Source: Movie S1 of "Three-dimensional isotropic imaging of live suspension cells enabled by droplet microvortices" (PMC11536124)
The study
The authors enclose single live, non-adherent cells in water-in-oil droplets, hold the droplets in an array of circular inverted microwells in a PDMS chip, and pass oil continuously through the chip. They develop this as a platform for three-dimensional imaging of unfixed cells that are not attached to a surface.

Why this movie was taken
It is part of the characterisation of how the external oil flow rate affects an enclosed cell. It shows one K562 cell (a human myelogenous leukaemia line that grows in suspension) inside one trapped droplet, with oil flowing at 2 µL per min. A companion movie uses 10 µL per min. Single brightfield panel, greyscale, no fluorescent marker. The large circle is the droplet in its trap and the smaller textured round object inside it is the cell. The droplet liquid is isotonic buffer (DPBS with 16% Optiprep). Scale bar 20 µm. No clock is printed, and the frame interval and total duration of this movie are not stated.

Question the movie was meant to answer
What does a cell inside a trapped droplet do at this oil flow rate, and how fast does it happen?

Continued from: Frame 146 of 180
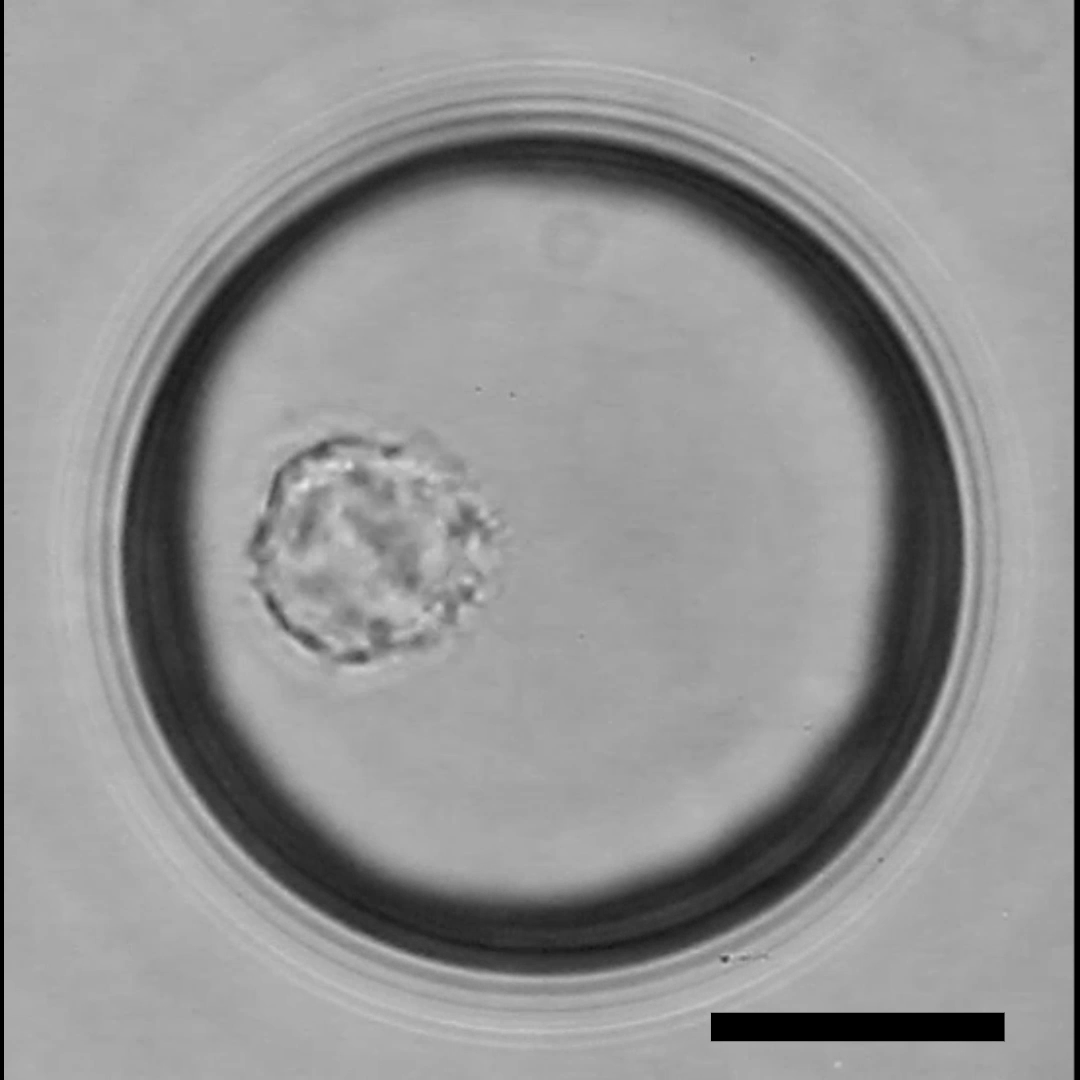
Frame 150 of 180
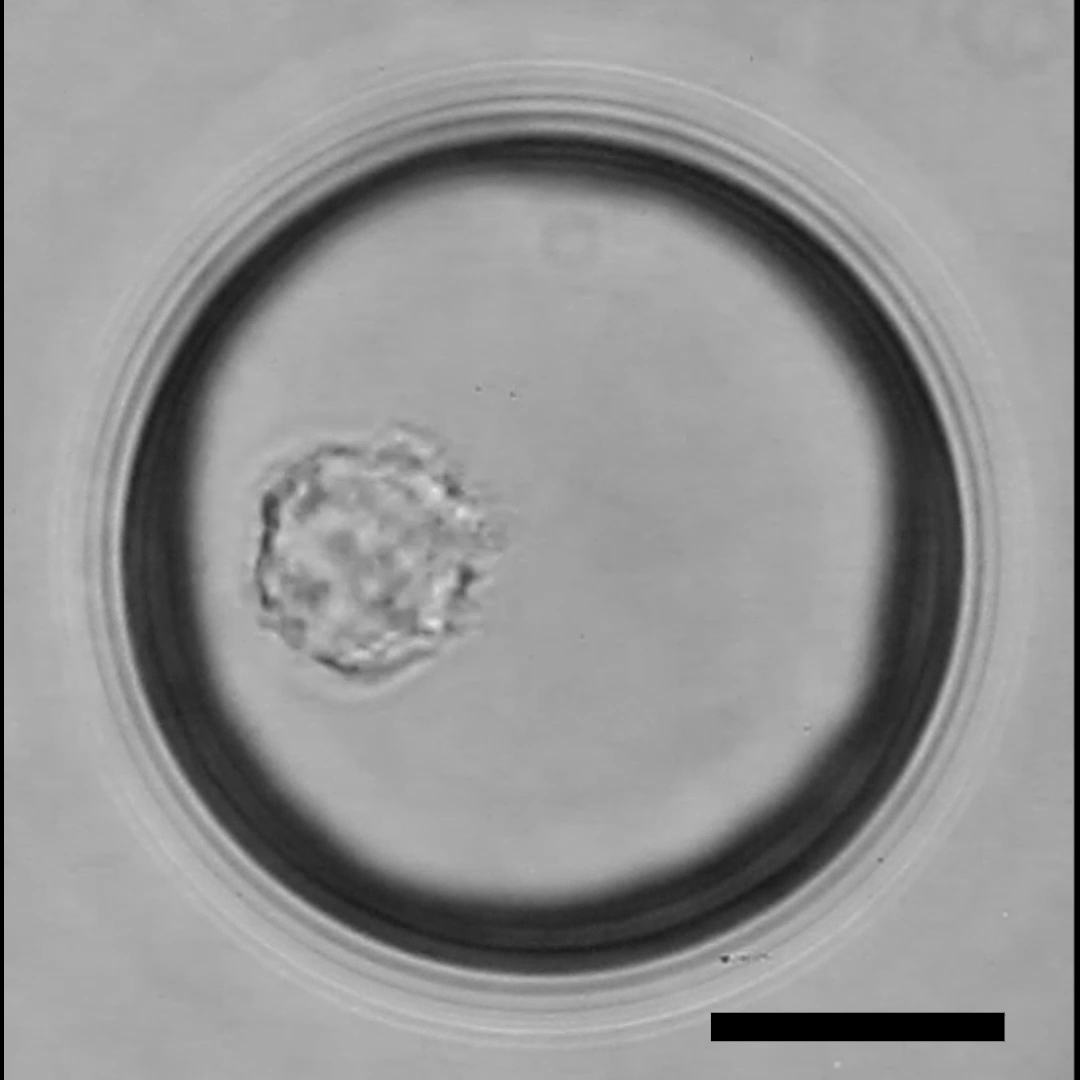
The cell keeps rolling about its rough-pole axis and brings its off-centre patch of projections up from the far side on schedule. The faint fringe on the upper flank at frame 146 is blurred and bulging at frame 148, then sharpens by frames 149 to 150 into ragged, fold-like processes, while the lower flank becomes a smooth arc. The same arrangement appeared at frames 110 to 111, 39 frames earlier. Sharpening is expected as the turn lifts fixed microvilli or ruffles into the focal plane, although some active ruffling cannot be excluded.

The dark spot that crossed the cell's middle at frames 30, 69 and 108 is back there at frame 147, and by frame 150 it lies almost 3 µm lower with almost no sideways shift. A compact structure that returns on four successive turns is a lasting one, perhaps a nucleolus, about 6 µm from the axis. The corner at the edge-facing pole also descends, and flattens by frame 150, so it probably lies slightly off the axis. The centre shifts only about 0.5–1 µm.

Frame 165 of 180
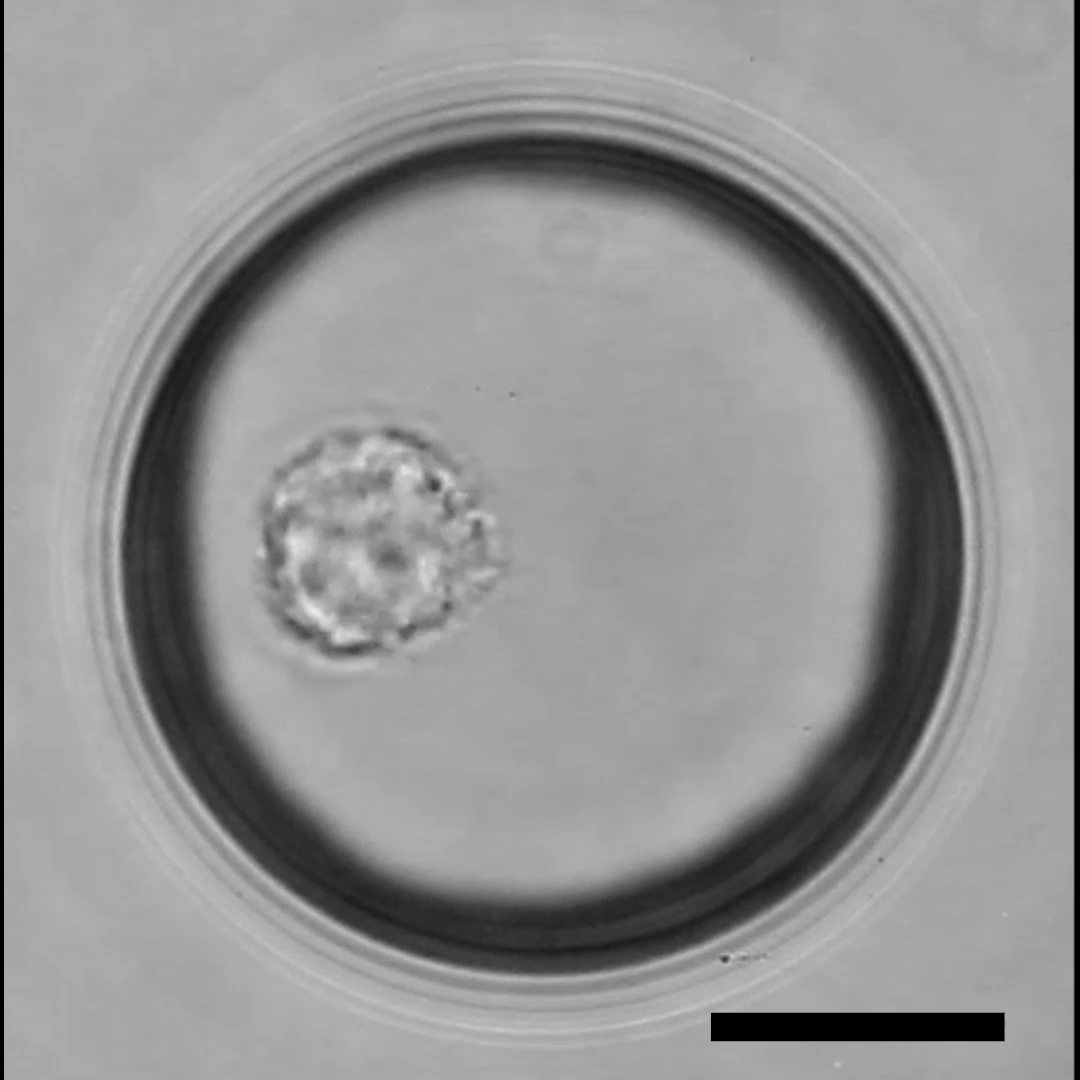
The cell has come round again, completing a fourth turn at about frame 157. Its spiky pole narrows to a point by frame 165, as it did at frames 48, 87 and 126. Three successive intervals of 39 frames mean a nearly steady spin of roughly 9° per frame, as expected if constant oil flow drives it. Without a frame interval this cannot be converted to seconds.

The steps between also return in order. The deep, curled fold turns into view on the lower flank beside the pole at frame 155 and is no longer distinct by frame 160, when dark, creased material lies on the upper flank beside the pole. Frames 116 to 121 showed the same sequence, and the curled fold also stood there at frames 38 and 77, so these are probably lasting membrane folds, although slow remodelling could alter their detail.

At frame 157 a smooth, rounded interior, probably the nucleus, fills much of the cell inside a granular rim. Round dark spots, perhaps nucleoli, stand out by frame 165. The cell's centre shifts only about 1 µm.

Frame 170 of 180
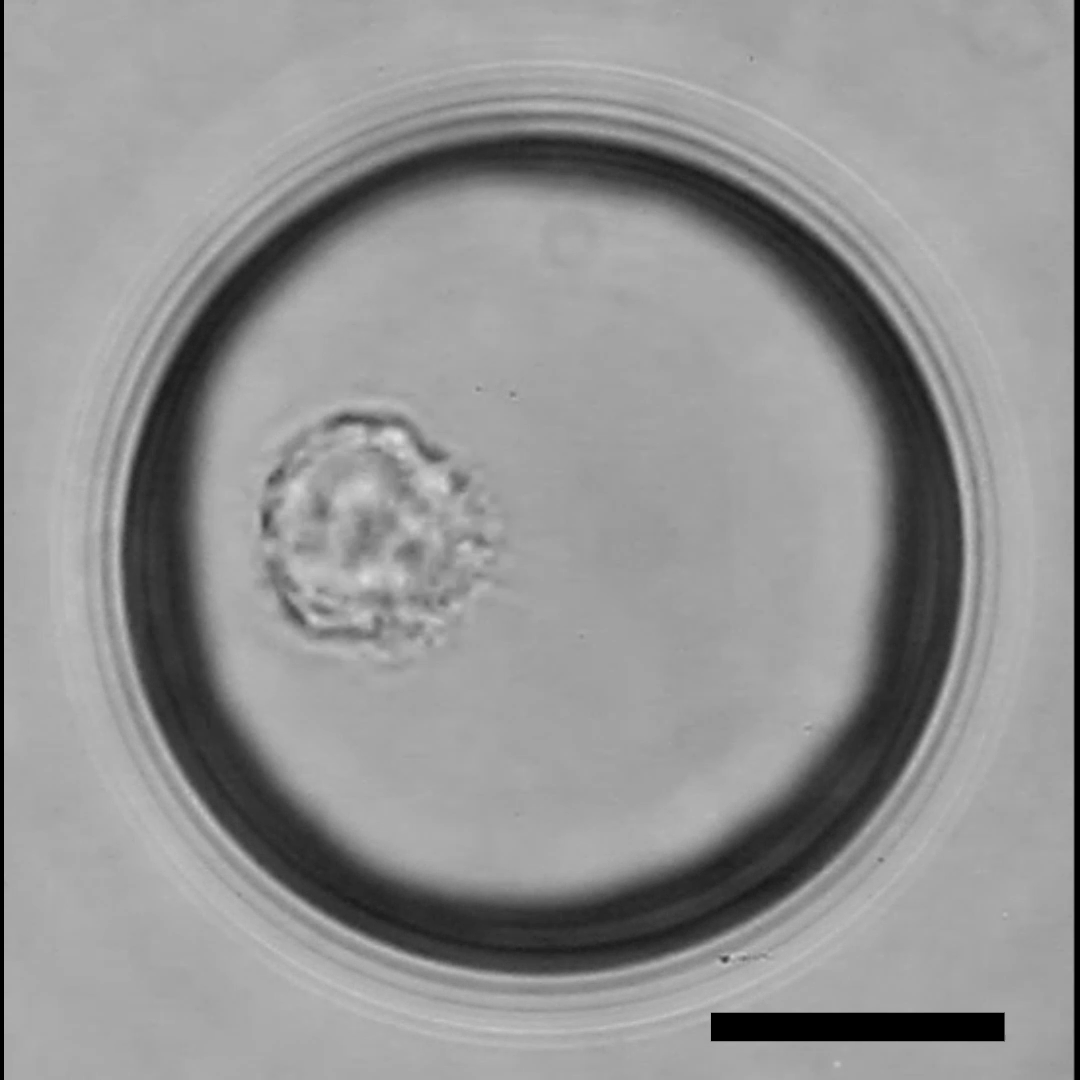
The cell keeps rolling and runs through the steps after its tapered view for a fourth time, on the same schedule. The rough pole is still tapered at frame 166 and becomes a broader, ragged row of spikes by frame 167. From frames 168 to 170 the fringe spreads onto the lower flank. This order followed the tapered views at frames 48, 87 and 126, always 39 frames apart, which supports lasting microvilli or ruffles on one off-centre patch. The turn shows no clear slowing or speeding up, as expected if steady oil shear sets it.

By frame 170 the upper flank beside this pole has flattened into a shallow dent, probably a surface fold coming into profile. A similar dent lay there at frames 92 and 131, so it is probably carried round rather than newly made. An arched contour encloses a smoother interior with dark spots, as expected of a nucleus and nucleoli, and resembles the view at frame 131. The cell's centre shifts by only about 0.5–1 µm, and no bleb forms.

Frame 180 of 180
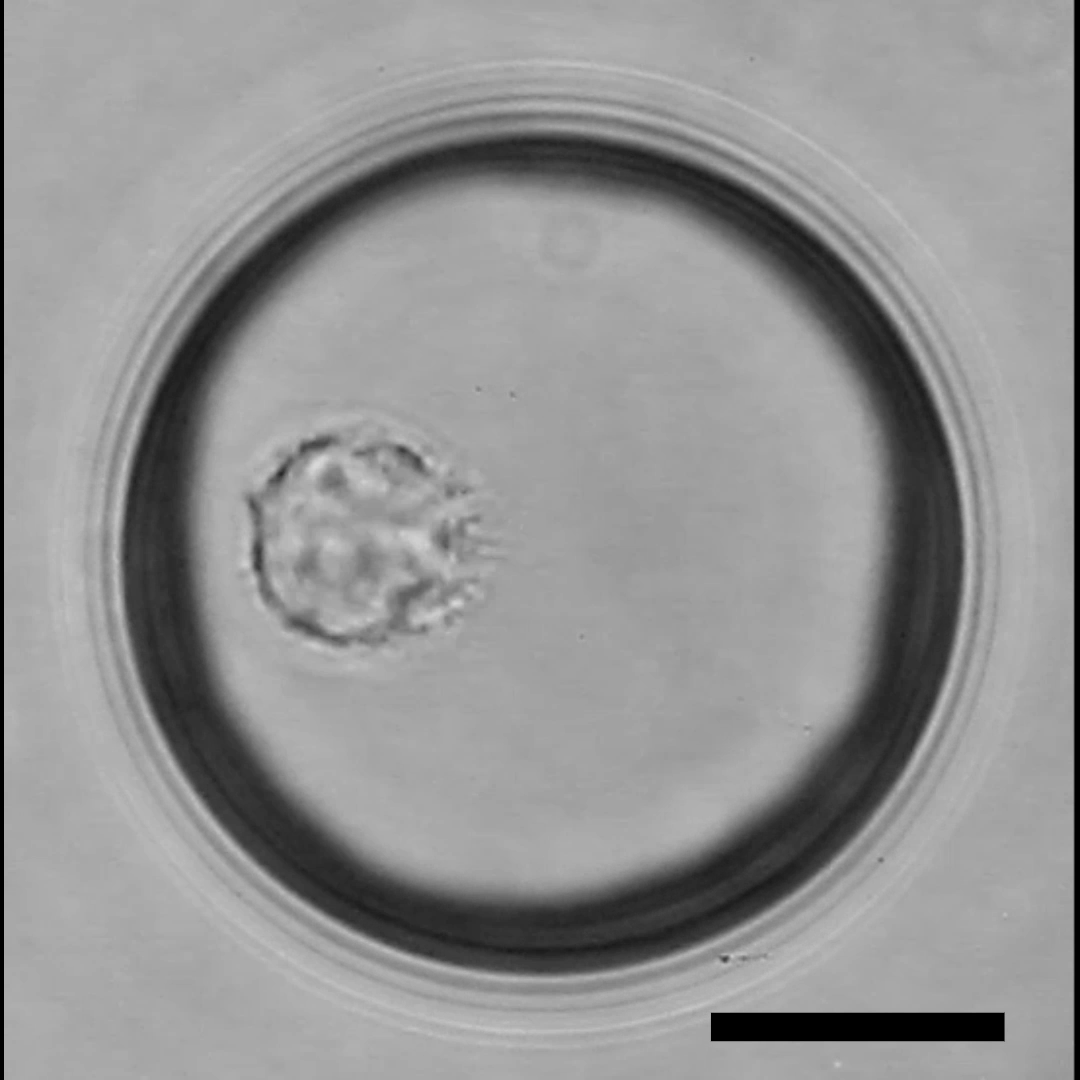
The cell completes its final stretch of the same steady roll, and its surface again passes through a known sequence. Ragged processes project from the lower flank at frames 172 to 173, as at frames 133 to 135. By frame 180 a deep crease lies on this flank beside the spiky pole, while the edge-facing side has an angular corner, a pairing seen at frames 102 and 141. That repeat at 39-frame spacing supports lasting membrane folds and projections turning into profile over fresh protrusion or blebbing.

At this rate the cell makes about 4.6 turns in 180 frames, yet its centre moves only about 1 µm in this stretch. It therefore presents many sides to one focal plane while staying intact in outline. Recirculating buffer driven by oil shear remains the likely cause, but this movie alone, with no change in flow, cannot prove it. The unstated frame interval still prevents conversion to seconds.

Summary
A K562 leukaemia cell has no substrate to grip in the droplet, so the surrounding buffer sets its motion. Oil passing the trapped droplet probably drags on its interface and drives recirculation inside, which would turn the cell, though the flow itself is not visible. From the first frames to frame 180, the cell rolls almost in place, bringing new faces into focus. Its axis lies near the image plane and runs from a spiky pole facing the droplet centre to the pole nearest the droplet edge. One dark spot descends through the cell's middle at about 1 µm per frame on every turn (from frames 30, 69, 108 and 147), while a granule near the edge-facing pole rises (frames 120–126), as expected of opposite sides of a turning body. The tapered spiky pole returns at frames 48, 87, 126 and 165, giving 39 frames per turn, or roughly 4.6 turns in total. The cell's centre swings about 0.7 µm to either side once per turn and has almost the same average position in each turn, so there is no net drift. Its outline stays intact without large blebs, and its membrane folds and projections mostly turn in and out of view.

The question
At 2 µL per min, the cell spins steadily about a nearly fixed in-plane axis, with no measurable net travel. The movie answers the first part clearly: the descending spot and the return of whole views, starting with frames 40–45 replaying frames 1–6, show out-of-plane rotation. It answers the speed only partly. One turn takes 38.9 frames, roughly 9° per frame, with no slowing or speeding up, but the frame interval is unstated, so no rate in seconds can be given. In the companion movie at 10 µL per min, a K562 cell in a similar position repeats about every 12 frames. If the two movies share a frame interval, which is not stated, five times the flow turns the cell about 3.3 times faster. Oil shear is the likely cause, and that comparison would support it, but one cell per rate and no stopped-flow control cannot prove it.

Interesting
1. The cell lies about 12 µm from the droplet centre, yet its spin axis, extended, passes within about 1 µm of that centre in the image. A cell sitting on the axis of the droplet's internal circulation would spin without orbiting. Simulations of cells in droplets found just that at a flow stagnation point, and orbiting elsewhere (PMC8304737). Confidence is moderate, because depth is not seen. Tracer beads in the buffer would test it.

2. The cell looks polarised, with spiky projections at one pole and a smooth, probably nuclear region often toward the other. Chemokine-stimulated T cells gather phosphorylated ezrin/radixin/moesin proteins at a uropod (PMC3619129), so this may be a similar state. Confidence is moderate for the surface asymmetry and low for its identity. In the study's Hoechst movie another K562 nucleus is deeply indented, so the smooth region need not outline a simple round nucleus. Labelling ezrin, actin and DNA in one cell would test it.

3. The folds and fringe recur in order each turn, with the interior turning along with the surface, but the likeness fades: a view is close to its counterpart one turn later, weaker after two turns, and barely recognisable overall after four, although a few landmarks persist. The last turn repeats more faithfully than the first. Slow remodelling or a slight tilt of the axis could explain this. Confidence is high for the fading and low for its cause. Membrane and nuclear labels imaged in three dimensions, with and without latrunculin, could separate these.

